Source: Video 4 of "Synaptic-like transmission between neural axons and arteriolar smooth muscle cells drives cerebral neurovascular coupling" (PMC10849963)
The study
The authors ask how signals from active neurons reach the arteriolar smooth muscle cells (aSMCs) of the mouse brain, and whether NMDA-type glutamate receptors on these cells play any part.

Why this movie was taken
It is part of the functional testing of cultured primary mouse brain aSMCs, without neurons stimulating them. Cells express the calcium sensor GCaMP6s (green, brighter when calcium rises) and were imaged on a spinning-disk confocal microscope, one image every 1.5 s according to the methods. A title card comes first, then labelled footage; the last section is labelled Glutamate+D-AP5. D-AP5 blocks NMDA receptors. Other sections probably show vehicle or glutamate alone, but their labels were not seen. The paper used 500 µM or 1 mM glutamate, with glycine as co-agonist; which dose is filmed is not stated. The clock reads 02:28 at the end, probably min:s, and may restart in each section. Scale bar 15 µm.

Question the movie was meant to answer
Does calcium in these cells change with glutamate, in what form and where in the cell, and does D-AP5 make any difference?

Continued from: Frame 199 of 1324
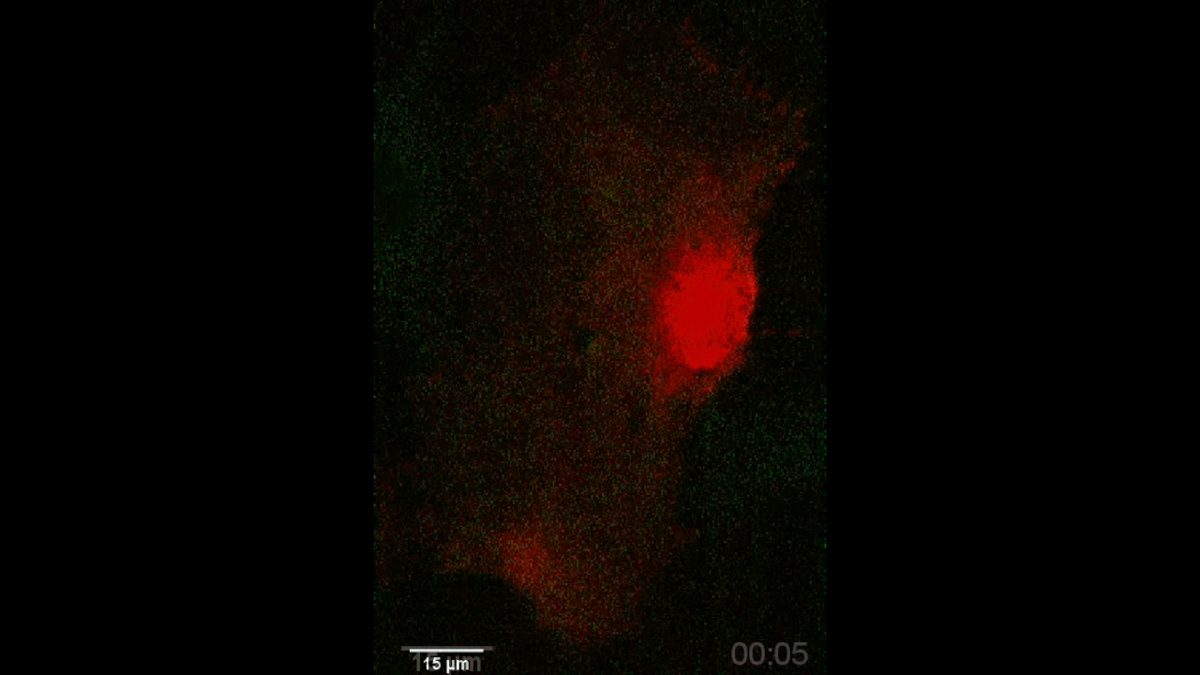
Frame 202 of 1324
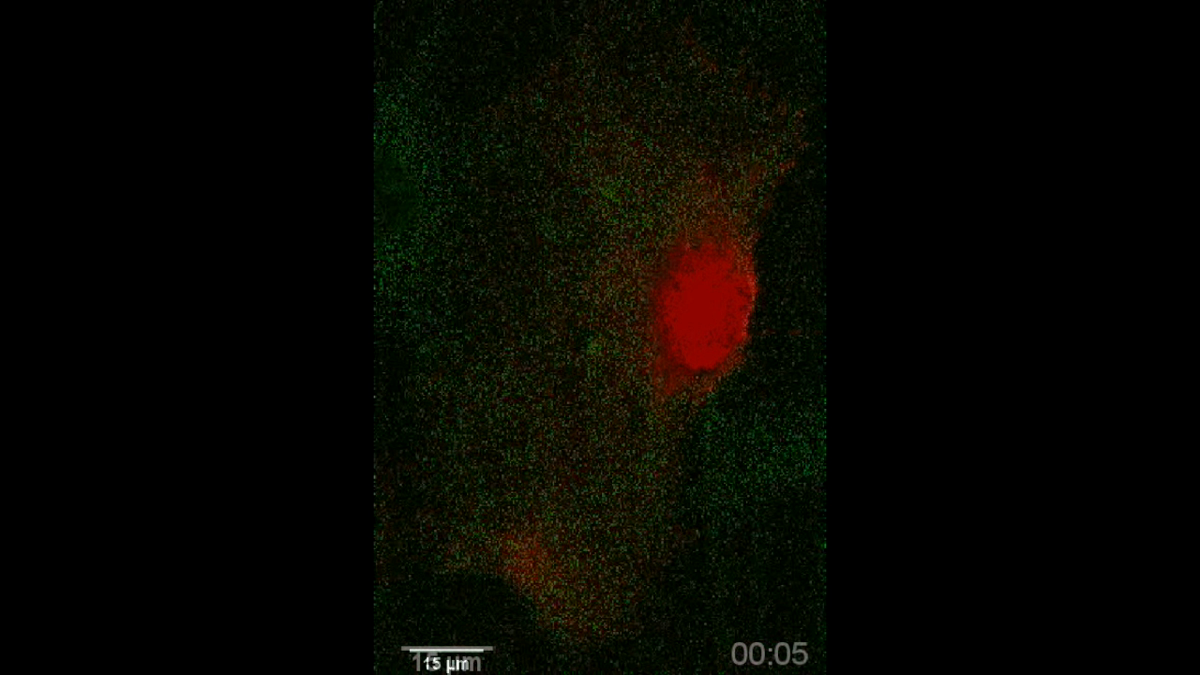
The smooth muscle cells show no calcium event here. GCaMP6s signal strengthens while tdTomato dims, but the clock stays at 00:05, so this is one view replacing the other rather than calcium rising or the marker being lost.

The emerging GCaMP6s signal is weak and spread out, with broader faint areas at two sides of the field and the same two small spots, each about 3 µm across, holding their places. A low, diffuse signal fits cytosol near resting calcium. The spots could be sites of local release, but they could equally be pockets of concentrated sensor or autofluorescent lysosomes, which are common in cultured cells. Release sites should flicker from image to image, whereas the other two should stay steady, so the running footage can separate them. The treatment is still unlabelled, so this cannot yet be called an unstimulated baseline.

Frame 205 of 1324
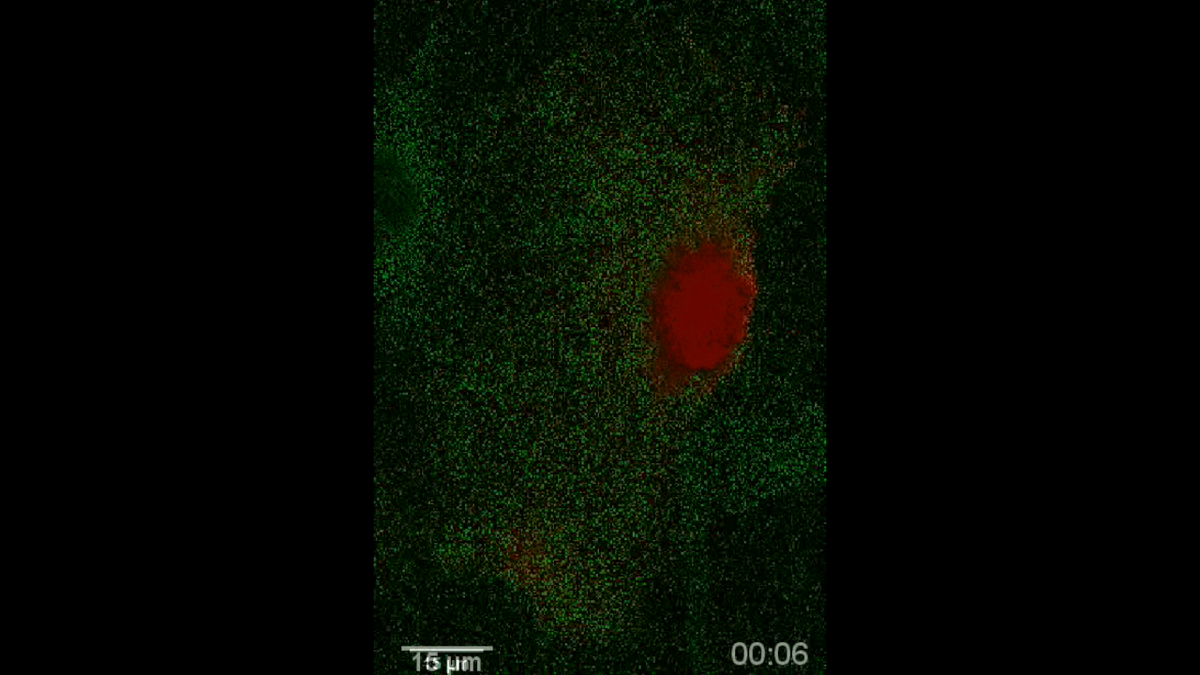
The smooth muscle cells give their first hint of calcium changing from one image to the next, though it is too weak to call an event. The clock has moved from 00:05 to 00:06, and the two small GCaMP6s spots no longer stand out, even though the calcium footage is still fading in. Their apparent steadiness in my last note came from a single clock time, so it was not real evidence of persistence. Their loss weakens the lysosome and trapped-sensor readings and would fit brief local release, but chance noise in this dim signal explains it equally well. Spots returning at the same places would favour release sites.

The remaining signal is diffuse, with no wave or cell-wide rise, and its overall brightening is the fade-in. A smoother patch at one side of the field persists and may be the thick part of a neighbouring cell. The treatment is still unlabelled.

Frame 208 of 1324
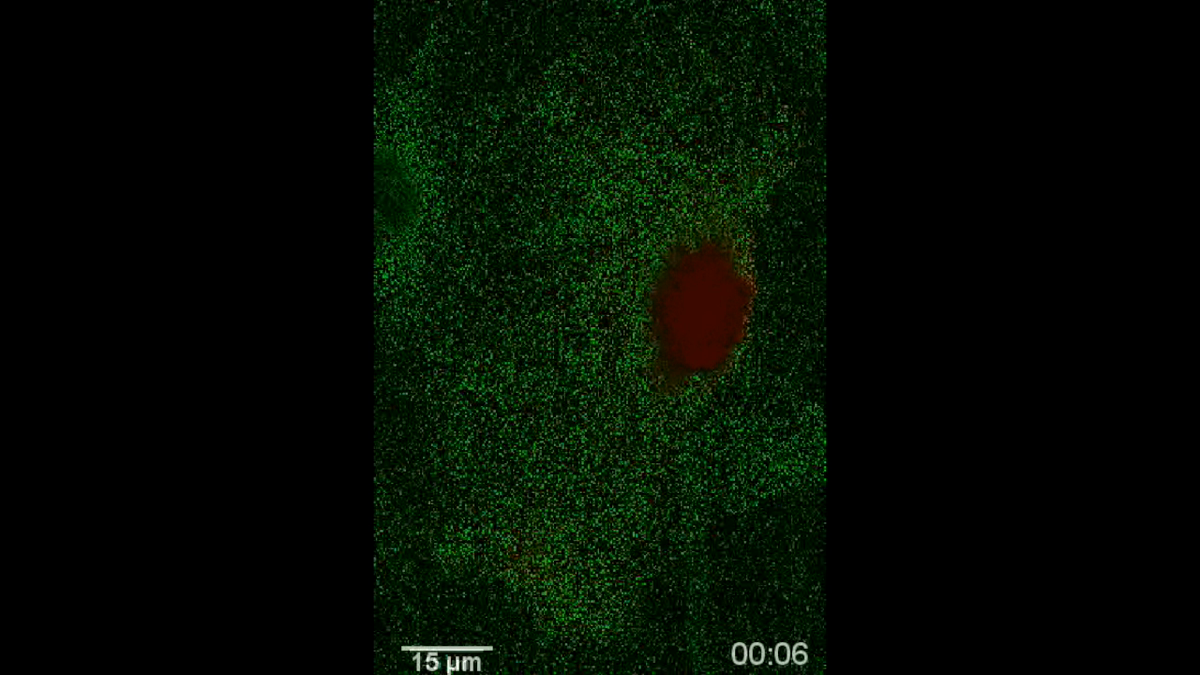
The smooth muscle cells show no calcium event here. The clock stays at 00:06 while tdTomato dims and GCaMP6s strengthens slightly, so this is still one view replacing the other. The diffuse GCaMP6s signal keeps its distribution, which fits low cytosolic calcium, but it says nothing about how calcium varies over time. The two small spots do not return, though at one clock time they had no real chance to.

The broad GCaMP6s area follows the marked cell down to its lower patch, with the outlines coinciding, so both views show the same cell. The areas at the two sides stay outside the tdTomato outline and are probably neighbours. Their lineage is unknown: they could be another cell type, or smooth muscle in which Cre did not act. The thick tdTomato region has little visible grainy GCaMP6s signal. I predicted it would look brighter in GCaMP6s, and that is not supported so far: if this is the nucleus, a sensor kept in the cytosol would be scarce there, but the fading marker could also hide it. Treatment remains unlabelled.

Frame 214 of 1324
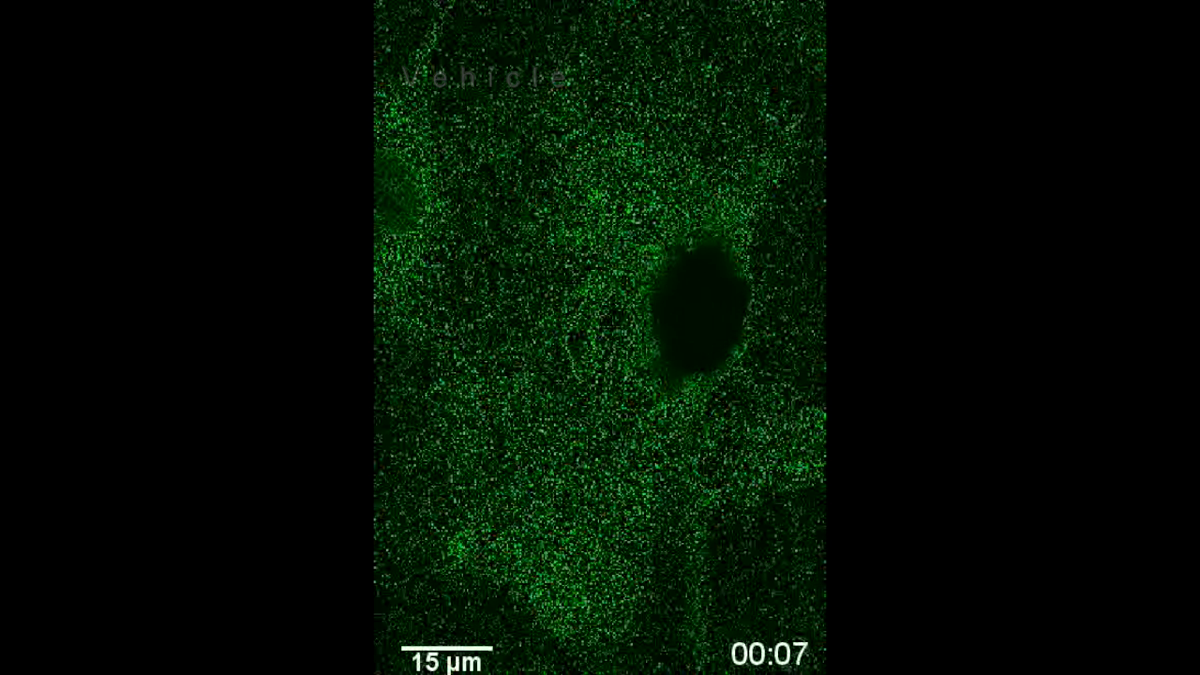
The smooth muscle cells stay quiet, and this section is now labelled vehicle, so the weak, diffuse GCaMP6s signal can serve as a reference without added glutamate. From 00:06 to 00:07 no local spot or wave stands out above the grain. The overall brightening accompanies tdTomato's disappearance and is probably still the fade.

With the marker gone, the thick tdTomato region becomes a smooth dark oval, about 15 by 22 µm, and the fading marker can no longer explain the missing signal there. The oval is probably at or around the nucleus, where a cytosolic sensor would be scarce. But it is darker than the cell-free surroundings and lacks their grain, which sensor exclusion alone would not produce. Some processing of the image probably contributes, such as subtraction of a steady or marker signal. Darkness there therefore does not establish low calcium. Single seconds of vehicle are too few to measure spontaneous activity.

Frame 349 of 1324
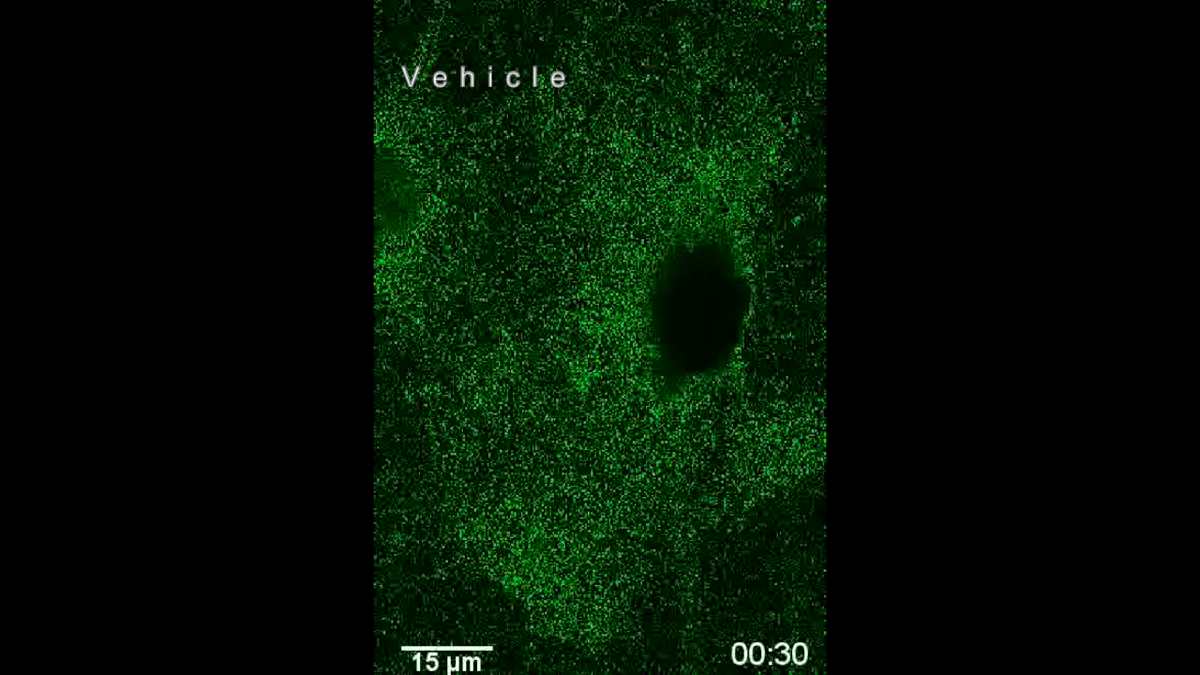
The smooth muscle cell is already making local calcium events under vehicle, so some activity here needs no added glutamate. About 7 µm from the dark oval a GCaMP6s focus flickers at 00:14–00:15, then flares at 00:19–00:20 to about 1.8 times its usual level, and blurs from about 3 to 8 µm across by 00:21. The same place brightens again at 00:29–00:30. A second focus, about 4 µm across and 13 µm from the oval, lasts from 00:26 to 00:30, and a weaker one flickers in the thin periphery at 00:27 and 00:29.

Returns at one place suggest a fixed channel or store site. Ryanodine-receptor sparks in an intact artery half-decay in about 20 ms (PMC3170618), so foci lasting seconds are more likely repeated or longer release, perhaps through IP3 receptors, extended by the sensor's slow decay. Local entry through the membrane is also possible. The clock advances one second per image where the methods give 1.5 s, so real durations may be longer.

The diffuse signal also climbs by about a quarter, most in the lower patch, while cell-free areas stay steady, so resting calcium is probably drifting up before glutamate. No wave crosses the cell. A glutamate effect must therefore show as more frequent, larger or longer events, not merely as their presence.

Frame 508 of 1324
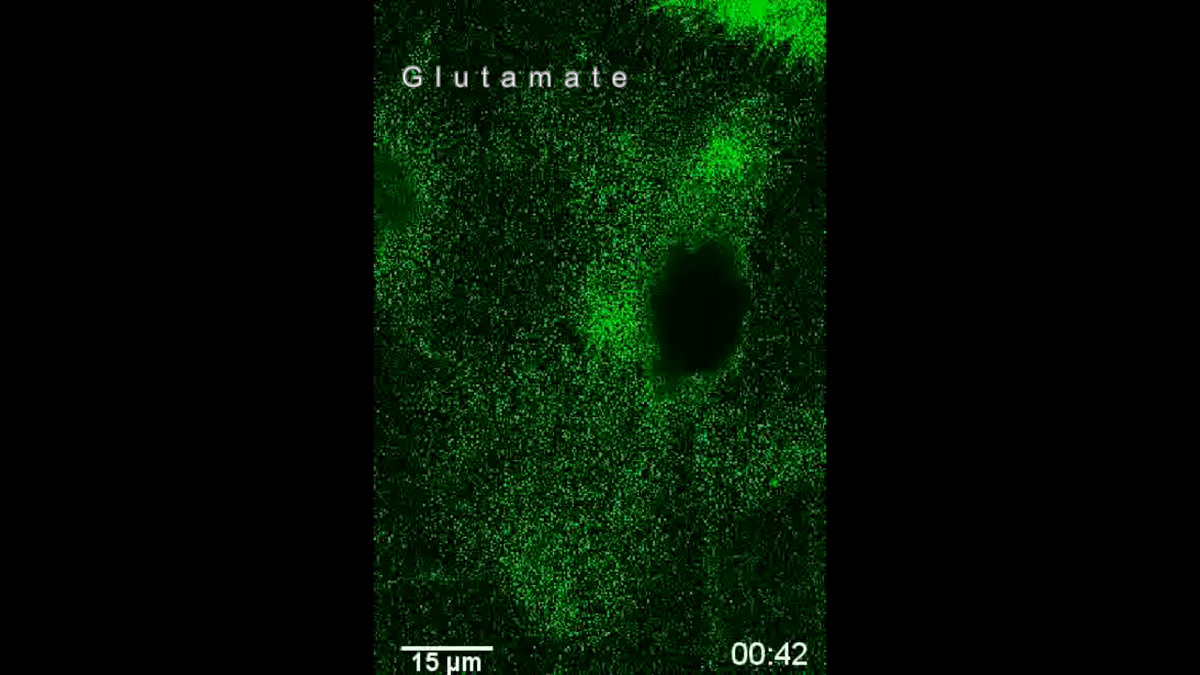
After glutamate is introduced, the smooth muscle cell produces stronger and longer local calcium events than under vehicle, without a cell-wide rise. At 00:37 a compact GCaMP6s focus about 4 µm across lights up about 7 µm from the dark oval, at the same site that flared at 00:20. It now reaches about 2.6 times its usual level, against 1.8 before, and is still bright after 5 s, having blurred to about 8 µm by 00:42. A second focus beyond the oval's upper end starts at 00:36 and is at its brightest by 00:41–00:42. The lower patch does not rise.

Glutamate thus appears to strengthen a site that was already active, although a second spontaneous event there cannot be excluded. Focal onset then blurring fits local release or entry followed by diffusion of calcium and bound sensor; a regenerative wave would probably have crossed the cell in 5 s. Clustered NMDA receptors or IP3-driven store sites could each give separate foci.

The largest response is outside this cell. A speck shows at the field's edge at 00:33, and from 00:36 a flare grows to about 30 µm wide beyond the cell's ragged margin. No tdTomato lies there, so this neighbour is not shown to be smooth muscle and may have other glutamate receptors. The last vehicle image is held before the label changes, so the delay after glutamate addition is unknown.

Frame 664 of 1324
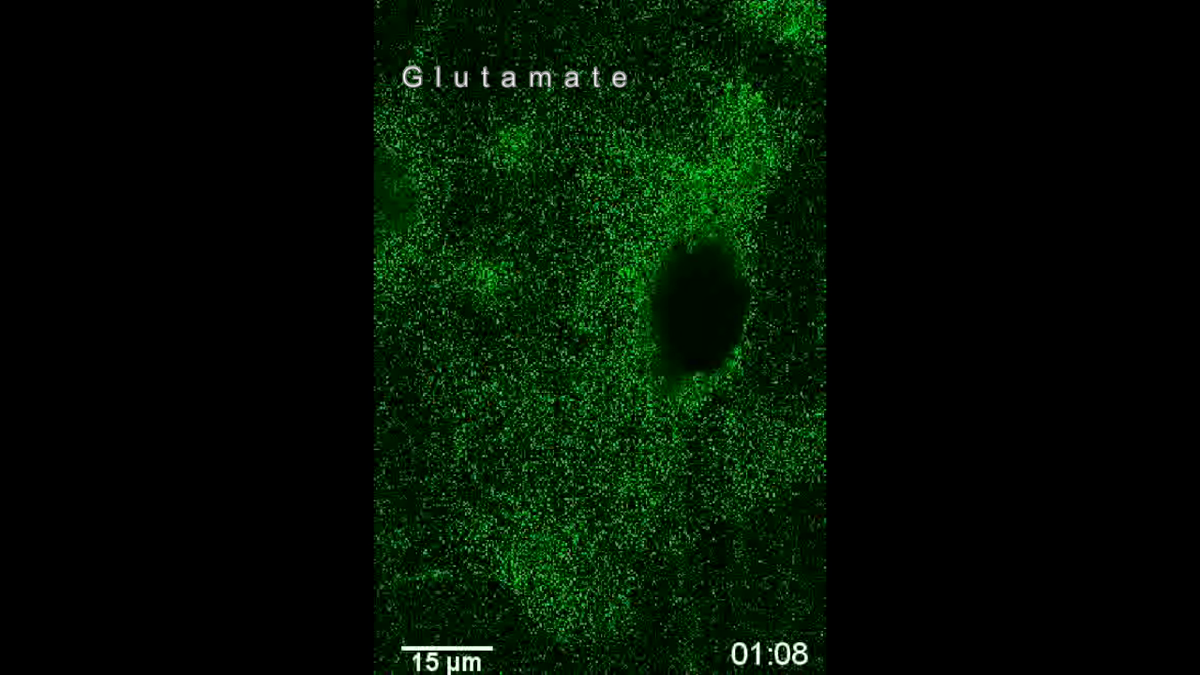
With glutamate present, the smooth muscle cell sustains local calcium rises for tens of seconds, at sites that switch on at different times and still without a cell-wide rise. The focus beside the dark oval spreads and fades by 00:46, but the one beyond the oval's upper end holds a plateau until about 01:05, extends toward the cell's upper margin from 00:45, and is falling by 01:08.

In the thin cytoplasm about 27 µm from the oval, a new GCaMP6s focus appears at 00:47. It peaks at about 3.4 times its usual level at 00:52, when it is about 8 µm wide, sinks to about twice that level by 01:02, and strengthens again by 01:07, never reaching baseline. A farther site rises from 00:44 to 00:50 and again at 01:07–01:08. Such lasting, anchored rises need a continuing supply of calcium, from repeated opening of membrane channels or store release, with pumps and buffers keeping each one local. Neither NMDA receptor entry nor IP3-driven puffs can be excluded.

The unlabelled neighbour's large signal shrinks and dims over about 25 s, much slower than GCaMP6s decay alone, so its calcium is probably being cleared gradually; edge retraction could contribute. The main cell's outline does not move, so no contraction is visible.

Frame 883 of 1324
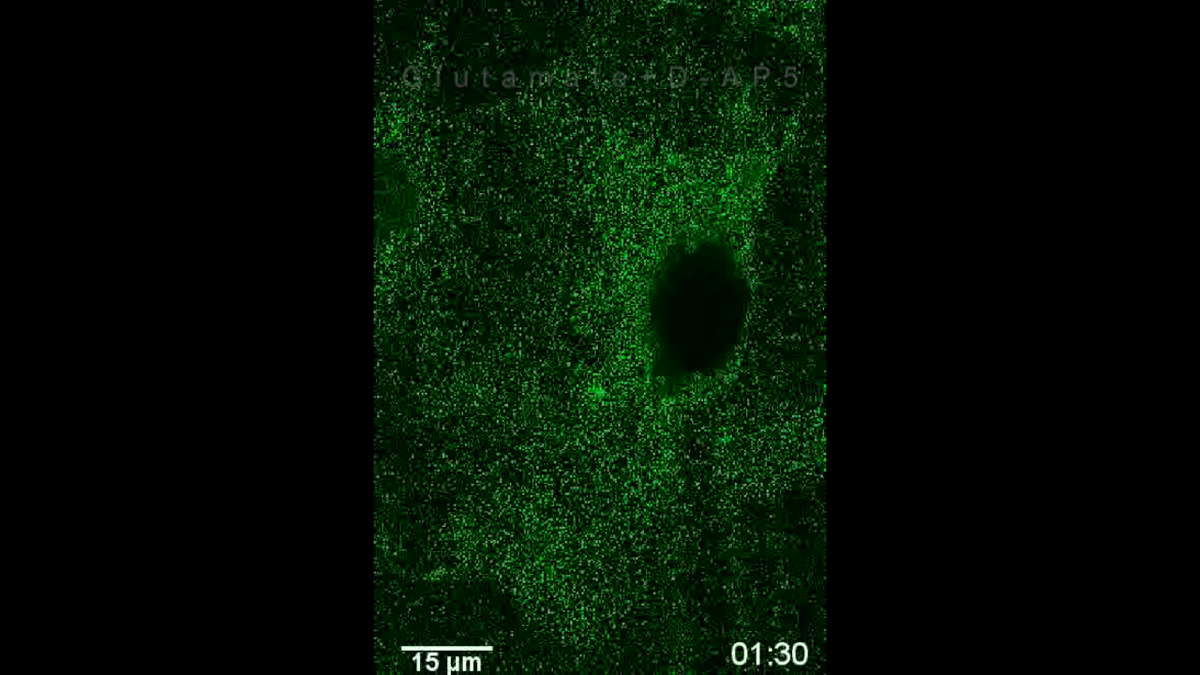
The smooth muscle cell's long-lasting glutamate-period rises subside before D-AP5 is labelled, but new brief foci still appear. The nearer thin-cytoplasm focus is gone by 01:11, the farther one by 01:13, and the region beyond the oval's upper end is back near its vehicle level by 01:14. The neighbour's signal has cleared by about 01:15.

Then a GCaMP6s focus about 4 µm across lights up roughly 18 µm from the oval, toward the lower patch, at 01:18 and spreads as it fades to 01:20. A brighter one, about 2.6 times the local level, flashes in the thin cytoplasm at 01:21, about 7 µm from the earlier recurring site, and is mostly gone by 01:22. Stores and sensor therefore still work, and the change is from lasting rises to short ones, as if receptors desensitize or supply weakens while release sites stay ready. Only a faint return of the farther site at 01:24–01:25 precedes a few quiet seconds. Some of any later quiet could thus come without D-AP5.

At 01:30, as the Glutamate+D-AP5 label fades in, another spot about 3 µm across appears roughly 10 µm from the oval. If the blocker is already acting, this event may use stored calcium or another channel. The last glutamate image is held through the transition, so any unfilmed drug incubation cannot be judged. No contraction is visible.

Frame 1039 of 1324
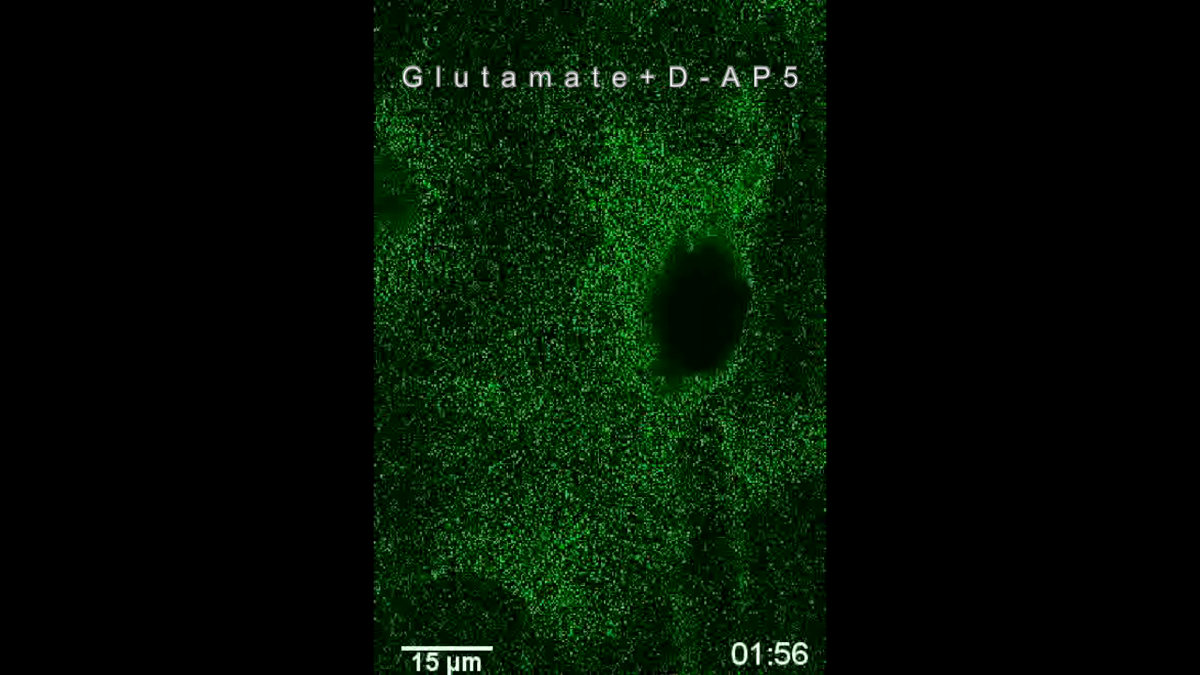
With glutamate and D-AP5 present, the smooth muscle cell settles into near-quiet. The focus near the oval at 01:30 is gone by 01:32, and no comparably sharp GCaMP6s spot, spread or wave appears through 01:56. The exception is a soft patch near the cell's upper margin, beyond the oval's upper end, which brightens modestly at 01:32 and from 01:36 to about 01:40, and again near 01:49. It lies where the sustained glutamate rise had reached, so some weak local release or entry continues there. The diffuse signal around the oval persists, so the sensor has not simply bleached away, and the other earlier foci sites stay silent. The neighbour does not flare again.

This contrasts with the large foci from 00:37 to 01:21 and fits NMDA receptors supplying or triggering those events. D-AP5 spares metabotropic receptors, so if they alone drove store release, foci should have continued unless desensitization or store depletion stopped them. The waning before D-AP5 keeps that alternative open, and the stretch is also quieter than vehicle, which points to something beyond loss of the glutamate effect, or to chance. D-AP5 also competes with glutamate, so block at millimolar glutamate would need a high D-AP5 dose, which is not given. No contraction is visible.

